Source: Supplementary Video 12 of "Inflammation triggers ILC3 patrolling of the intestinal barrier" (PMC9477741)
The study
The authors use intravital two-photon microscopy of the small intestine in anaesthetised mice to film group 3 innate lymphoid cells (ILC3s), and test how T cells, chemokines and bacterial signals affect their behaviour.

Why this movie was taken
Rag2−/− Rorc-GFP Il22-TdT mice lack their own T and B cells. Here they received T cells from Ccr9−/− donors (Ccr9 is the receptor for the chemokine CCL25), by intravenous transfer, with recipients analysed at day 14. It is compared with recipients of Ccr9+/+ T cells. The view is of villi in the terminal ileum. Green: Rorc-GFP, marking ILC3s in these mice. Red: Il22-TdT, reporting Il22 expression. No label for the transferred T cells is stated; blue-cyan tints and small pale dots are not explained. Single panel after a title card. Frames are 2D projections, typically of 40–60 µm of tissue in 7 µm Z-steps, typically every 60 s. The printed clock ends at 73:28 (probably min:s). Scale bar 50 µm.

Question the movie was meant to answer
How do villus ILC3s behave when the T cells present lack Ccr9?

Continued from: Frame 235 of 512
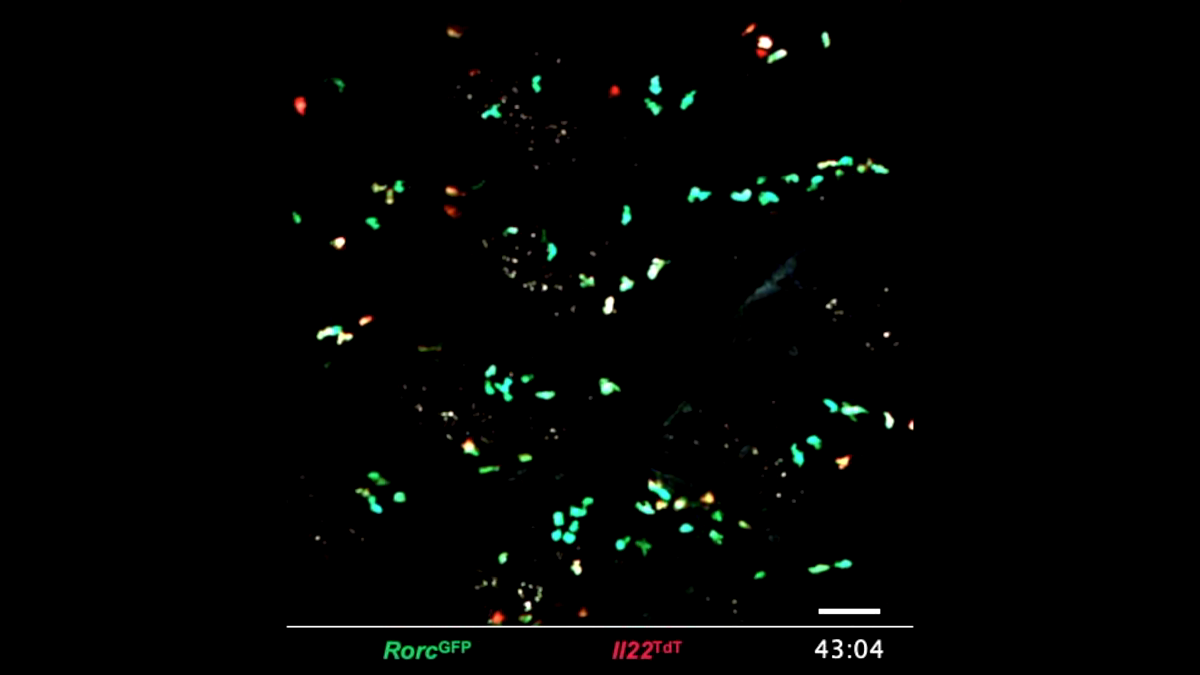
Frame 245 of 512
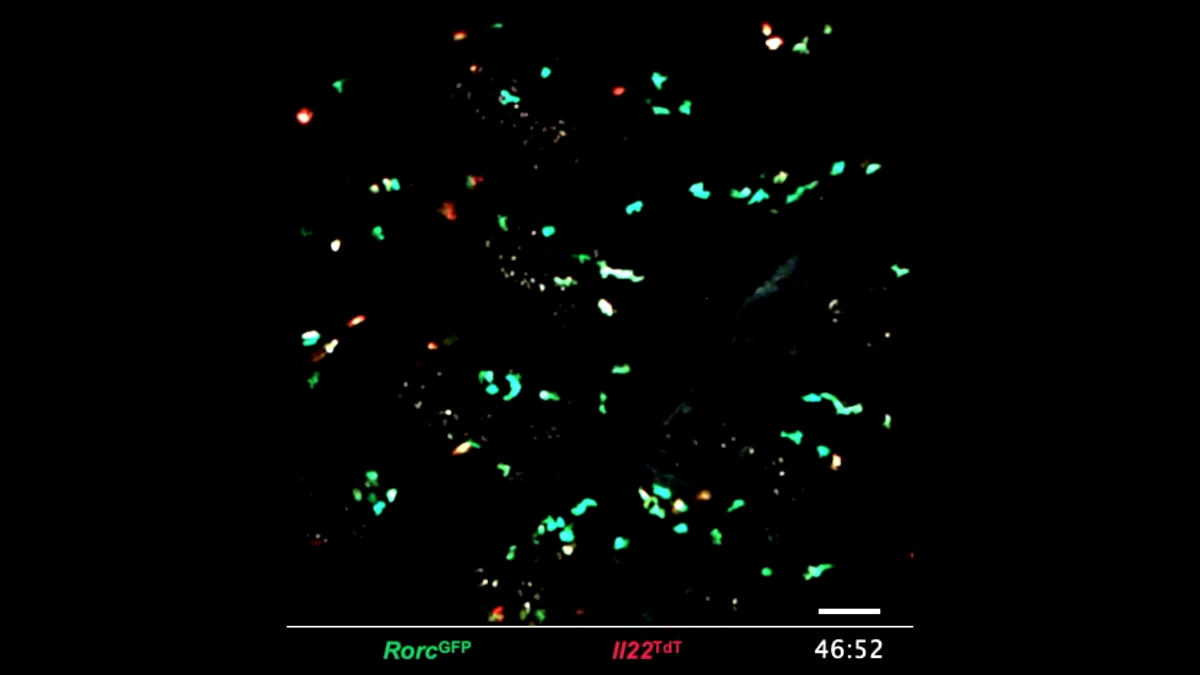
The ILC3s keep exchanging contact partners, so the group beside the central dot patch is partly re-forming rather than simply dispersing. Its follower reaches the Rorc-GFP-richer cell by 44:20, and together they form a stretched body, about 35 µm long by 46:52, probably two cells sliding past each other. The Il22-TdT-rich former partner stays just below, separate.

In the lower central tissue, the two cells that had just met, and looked like one forked body at 43:04, stretch into a dumbbell and then stand about 31 µm apart. Because two cells entered this contact and two leave it, it is a meeting of about three minutes and not a division. Conversely, two Rorc-GFP cells in the lower right tissue close a 20 µm gap and merge in outline.

In the left-hand tissue, a newly visible Il22-TdT-high cell moves about 16 µm to the edge of a double-reporter cluster; arrival from another depth is likelier than new expression. Such contacts could transmit signals or simply follow from crowded routes. Motility shows no sustained slowing, which remains compatible with available CCL25.

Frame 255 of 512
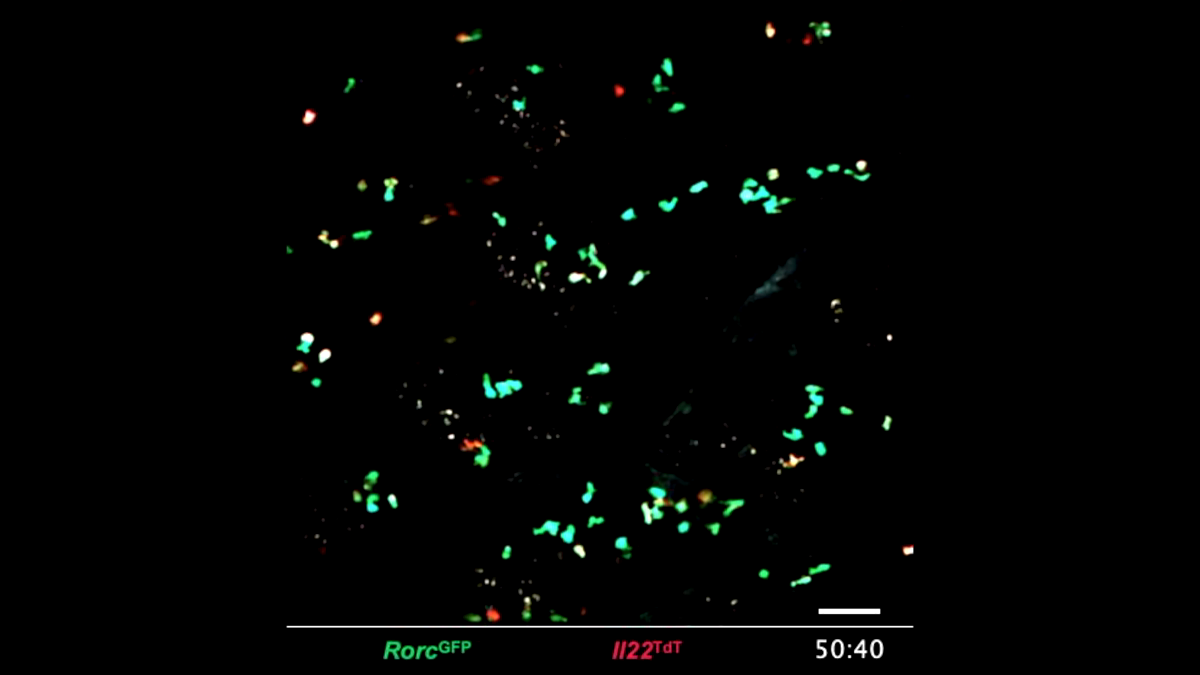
The ILC3s pair and part again while several make sustained, straight runs. Beside the central dot patch, the 35 µm body separates by 48:08, confirming that it was at least two touching cells; one draws away, while their Il22-TdT-rich former partner travels about 34 µm, roughly 9 µm per minute, past the group.

In the lower right tissue, a strongly Il22-TdT-positive cell covers about 35 µm in a near-straight line at a similar speed, stretching as it goes and ending branched. High Il22 history therefore does not slow migration, and the branching probably marks a switch from travel to probing.

Along the upper right track, one elongated Rorc-GFP cell joins its neighbours in a tight group, yet just ahead one body resolves into two cells about 29 µm apart. Crowding on a narrow path could explain both; a shared attractant would less easily explain the separation. Motility shows no decline, still consistent with CCL25 availability.

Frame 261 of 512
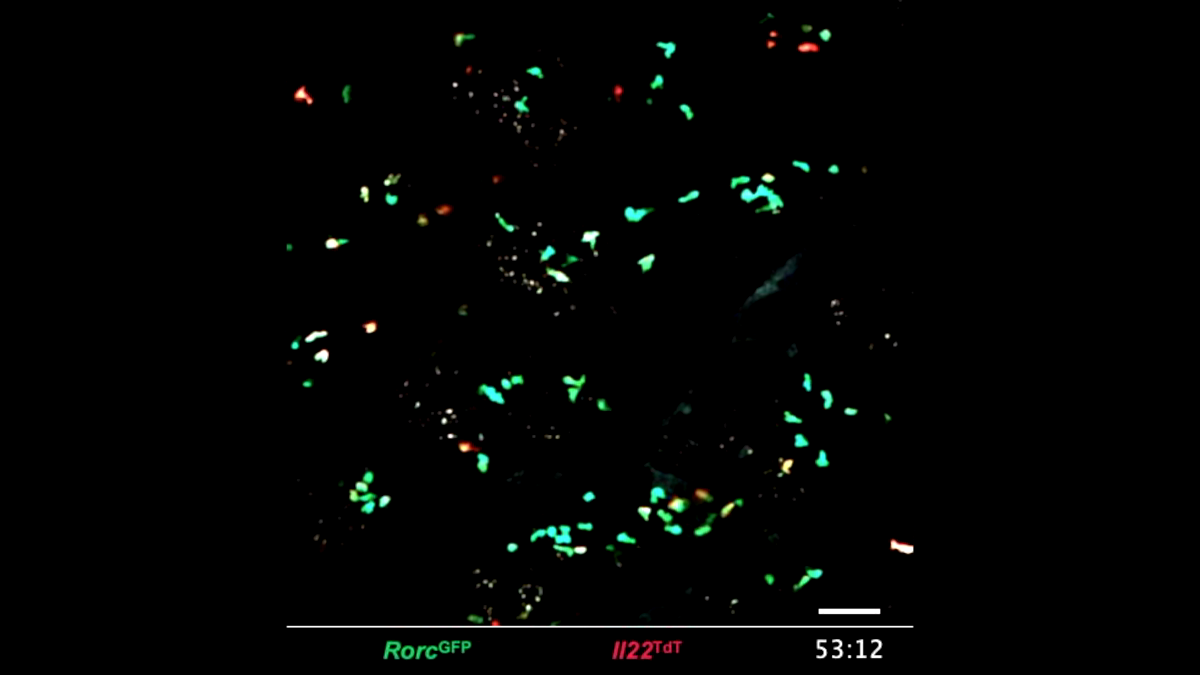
The ILC3s keep trading neighbours, and groups form and dissolve within minutes without gathering at one site. In the right-hand tissue, three stacked Rorc-GFP cells break up: the top cell leaves by 51:56 while the others join a cell below, and by 53:12 all stand apart. Elsewhere cells pair up. In the central tissue, one Rorc-GFP cell stretches across a gap of about 30 µm to its neighbour, and the two merge in outline. Along the upper right track, a cell crosses most of a 33 µm gap to meet another shifting slightly toward it, and a third follows by about 11 µm, supporting two-way traffic on a shared route.

Beside the central dot patch, one cell stretches to about 30 µm and then compacts. An Il22-TdT-high cell in the upper left tissue also elongates, then forks after moving about 18 µm, so both share this crawling style, probably driven by actomyosin. With no visible slowing, the behaviour still fits available CCL25 but does not isolate it.

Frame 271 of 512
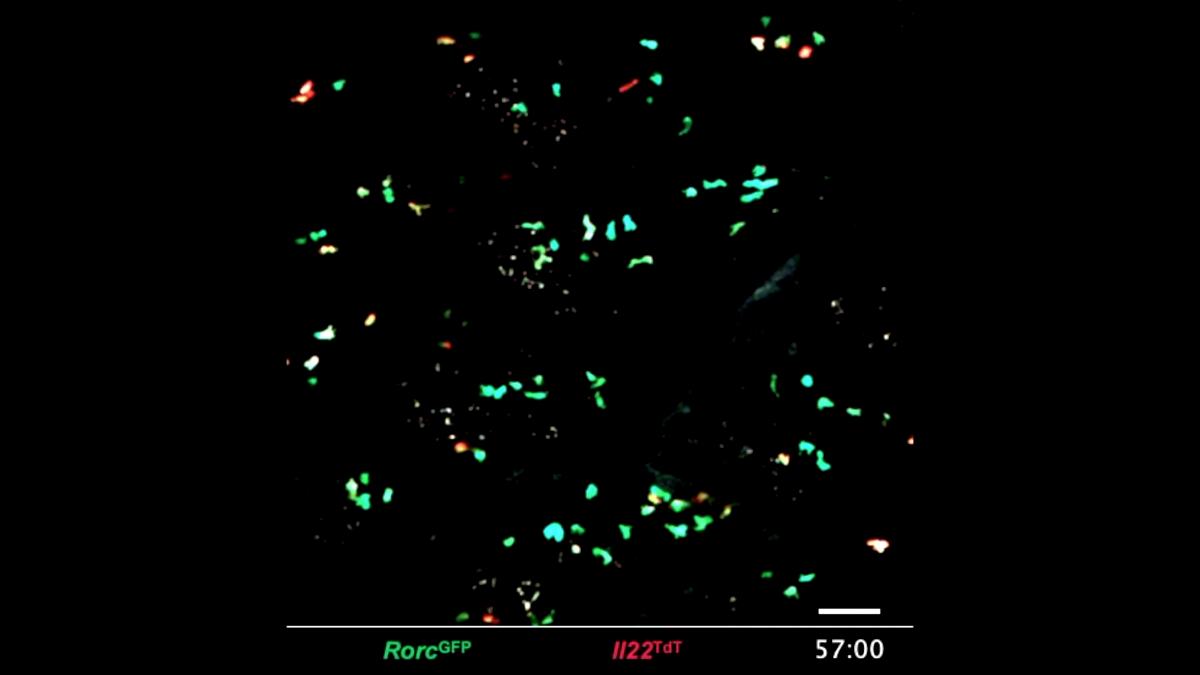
The ILC3s keep exchanging partners, and the pair that had just met on the upper right track now travels on together. Their forked body resolves into two Rorc-GFP cells by 55:44, confirming transient contact. Both move about 15–20 µm toward a nearly stationary double-reporter cell, and the three end side by side. Shared stroma or a common cue could align them.

Behind them, one cell leaves the cluster along the track at roughly 6 µm per minute, while another turns off below it at about 9 µm per minute, so the route has exits. The remaining cells compact, then spread. In the lower central tissue, a strung-out group instead condenses.

In the upper left tissue, an Il22-TdT-high cell appears at the field edge by 55:44 and touches a similar cell by 57:00: immigration, not new expression. Another at lower right crawls steadily for about 19 µm. Motility persists across Il22 histories, still compatible with available CCL25, but not proof of it.

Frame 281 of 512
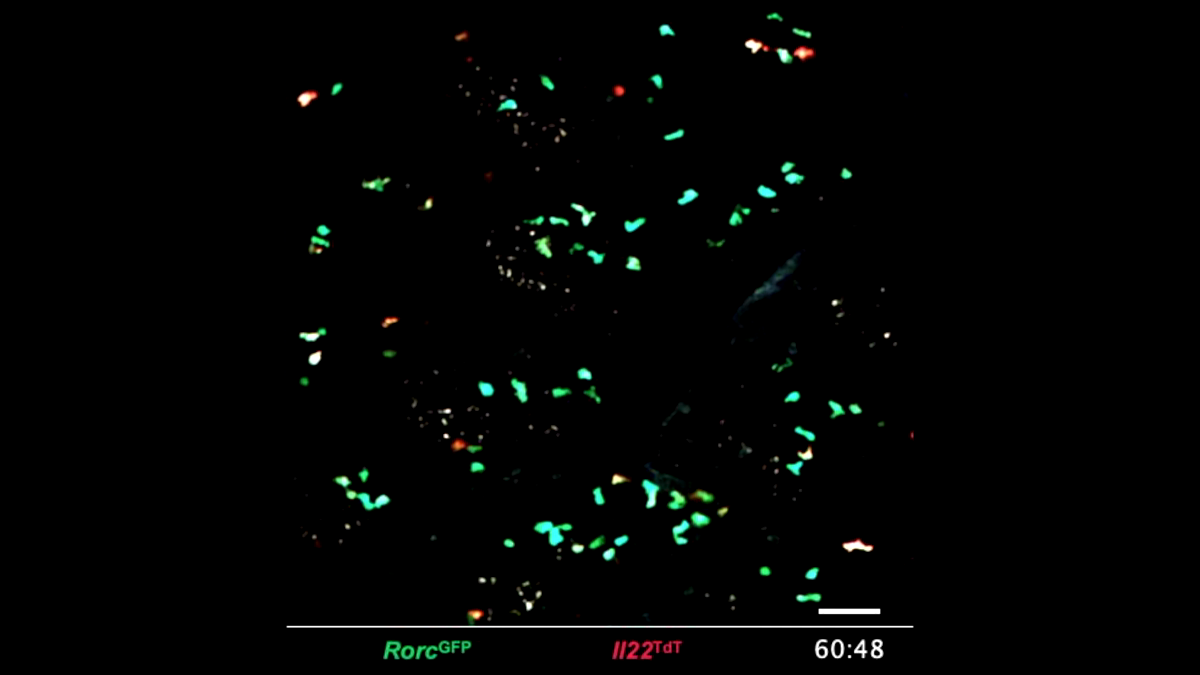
Crowding among the ILC3s is relieved again as cells string out along their routes. On the upper right track, the compact Rorc-GFP cluster opens by 58:16 and its cells fan out over roughly 55 µm by 60:48. Just ahead of it, two other Rorc-GFP cells close up into one body only about 20 µm long, so they probably overlap in depth or one has left it. The pair that had been travelling together farther on separates, one staying nearly in place while the other apparently turns off toward the central dot patch. The condensed lower central group also spreads back into spaced cells, showing that compaction was temporary.

Il22 history still does not separate movers from stayers. A double-reporter cell leaves the dense lower group at about 8 µm per minute, and another at right moves about 18 µm to sit between two Rorc-GFP cells. By contrast, the slim Il22-TdT-high cell in the upper tissue rounds up by 58:16 and then barely moves, probably pausing, though it could have turned end-on.

Dispersal argues against one lasting attractant focus, but not against diffuse CCL25 supporting motility.

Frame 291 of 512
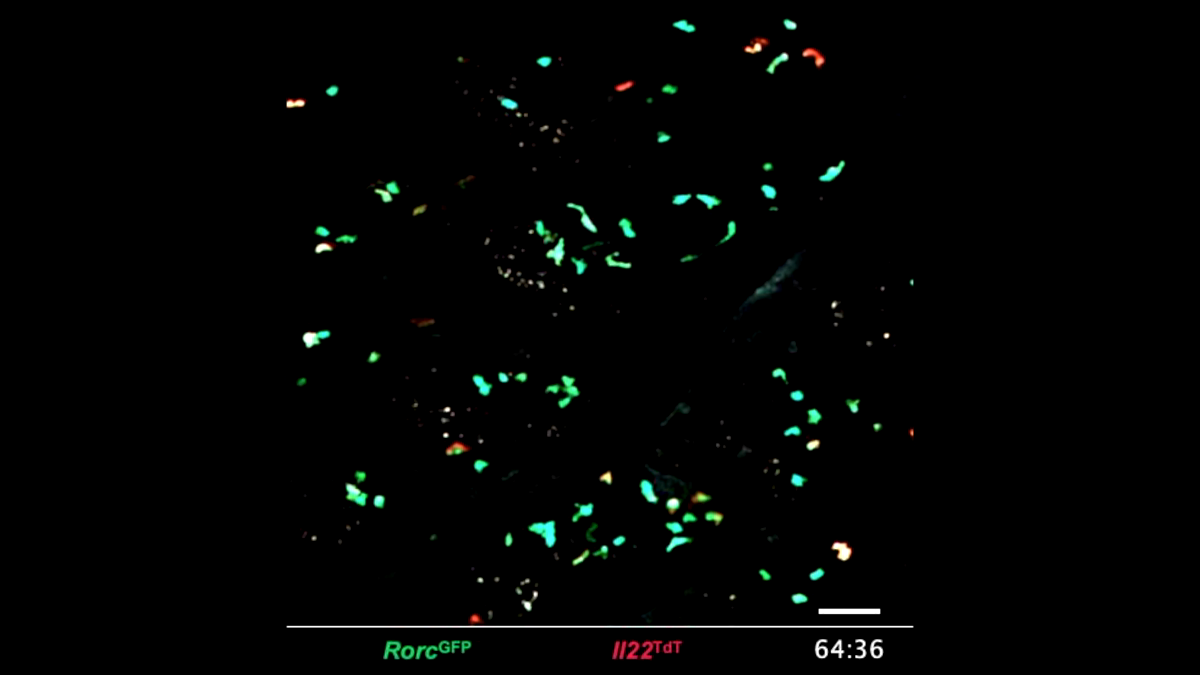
The ILC3s keep alternating between travel and brief contact, and the compact bodies again prove temporary. On the upper right track, the single short body lengthens at 62:04 and resolves into two Rorc-GFP cells by 63:20, confirming that the pair had overlapped. Farther along, a Rorc-GFP cell runs about 32 µm, roughly 8 µm per minute, and touches a nearly stationary neighbour. Below, two slim cells approach to about 23 µm and then part to about 42 µm, the brighter with a thin trailing extension, probably while threading through stroma.

The lower central group reverses its spread: its cells condense into one body by 63:20, then open into a lobed cluster.

An Il22-TdT-high cell in the left-hand tissue starts slowly, then travels about 26 µm while dimming, likely leaving the imaged depth. The rounded upper one re-elongates almost in place, supporting a reversible pause, though tilting remains possible. Motility persists, still compatible with available CCL25.

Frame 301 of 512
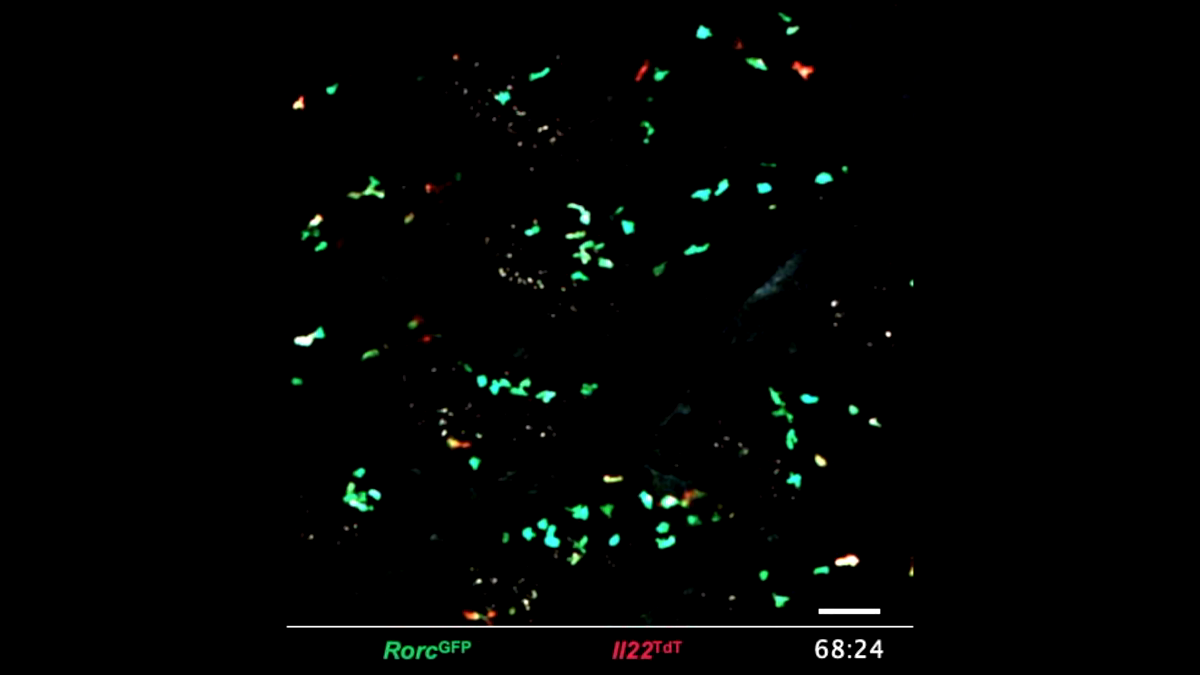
The ILC3s keep moving in files, and neighbouring files run in opposite directions. Below the upper right track, the two slim Rorc-GFP cells that had parted now travel the same way, back toward the group beside the central dots. They cover about 25 and 32 µm at roughly 7–8 µm per minute, while a pair just above moves about 16–18 µm the other way. This argues against drift or one uniform gradient and suggests stromal guidance.

The lower central cluster opens by 67:08 into a line of cells, ending about 100 µm long with one cell ahead. In the right-hand tissue, two Rorc-GFP cells join by 67:08, then realign as another comes down from above.

The Il22-TdT-high upper cell, apparently the one that had paused, moves about 19 µm and more than halves its gap to a Rorc-GFP cell, strengthening the case for a reversible pause. A double-reporter cell in the lower tissue elongates nearly in place. Late motility remains compatible with available CCL25, not proof of it.

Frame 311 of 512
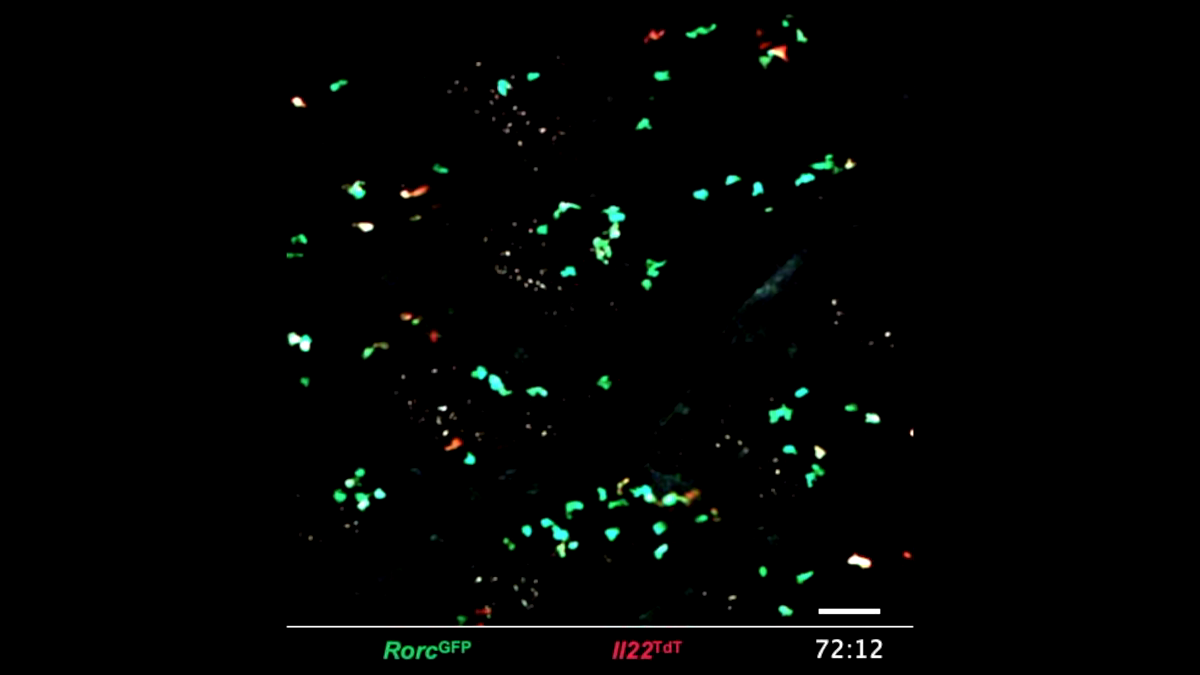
The ILC3s are still crawling at full pace near the end of the recording, and cells with opposite Il22 histories do so alike. In the left-hand tissue, a double-reporter cell leaves its Rorc-GFP neighbours and runs about 40 µm, roughly 10 µm per minute, along a nearly straight path. The Il22-TdT-high cell in the upper tissue, which had just approached a Rorc-GFP cell, leaves that nearly stationary neighbour and moves about 29 µm by 70:56, then stalls, so the approach led to no lasting contact.

Other cells meet. Below the upper right track, the faster of the two slim Rorc-GFP cells catches the leader and becomes forked on contact, again suggesting a switch from travel to probing. In the upper right tissue, an Il22-TdT-high cell closes most of a 37 µm gap to a Rorc-GFP cell.

The moves are variously directed, favouring local guidance over one attractant focus. Sustained motility fits available CCL25, but this movie alone cannot attribute it to Ccr9 loss in T cells.

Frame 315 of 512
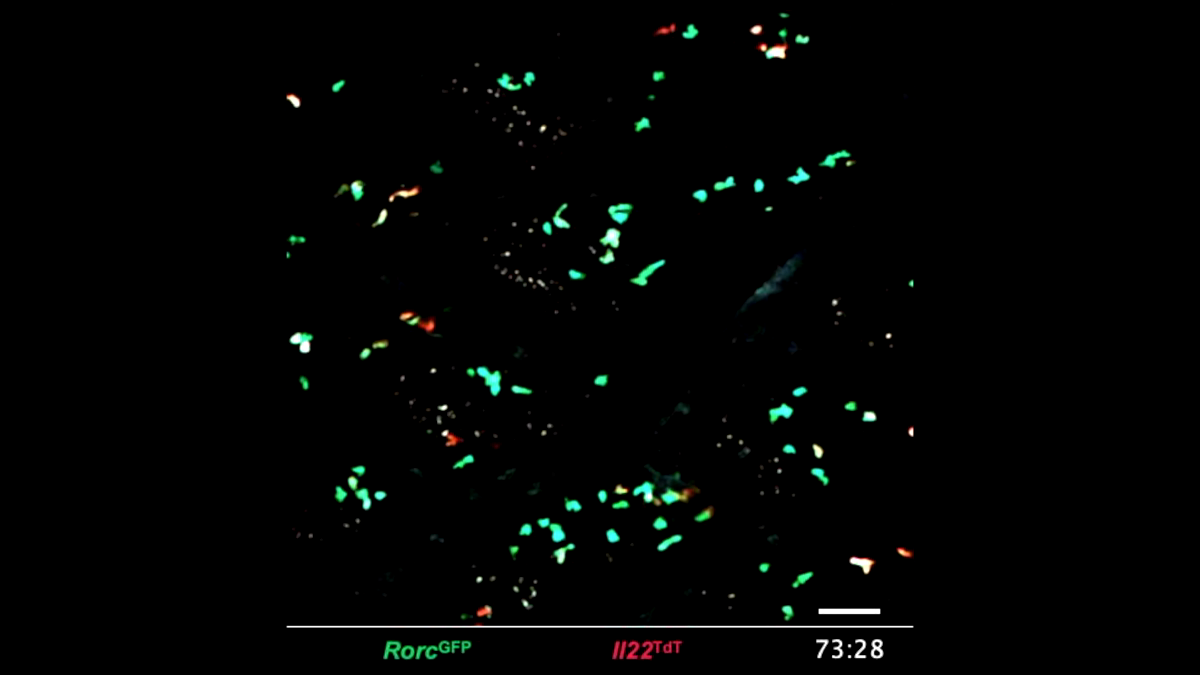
The ILC3s are still crawling and meeting at the last printed time point, with no slowing: typical cells average about 3 µm per minute late in the recording, as they did at the start. In the left-hand tissue, an Il22-TdT-high, Rorc-GFP-low cell moves about 11 µm to touch a pair of cells, and a double-reporter cell turns and stretches as it apparently moves about 16 µm toward an Il22-TdT-high neighbour. At the upper edge, another Il22-TdT-high cell extends toward a Rorc-GFP cell pulling in from about 24 to 12 µm.

Beside the central dot patch, the clumped cells space out along their line. Just beyond them, a forked Rorc-GFP cell and its round neighbour become one slim body about 30 µm long, probably two cells aligned along a confined path.

Not all company is brief: the small ILC3 cluster in the lower left tissue, present from the start, still holds together, shuffling almost in place. Il22-TdT is now weaker relative to Rorc-GFP than at 30:24, probably through bleaching or loss of bright cells from the imaged depth. Spared CCL25 is one explanation for the lasting motility, reduced T-cell entry another; neither the chemokine nor the T cells are identified here.

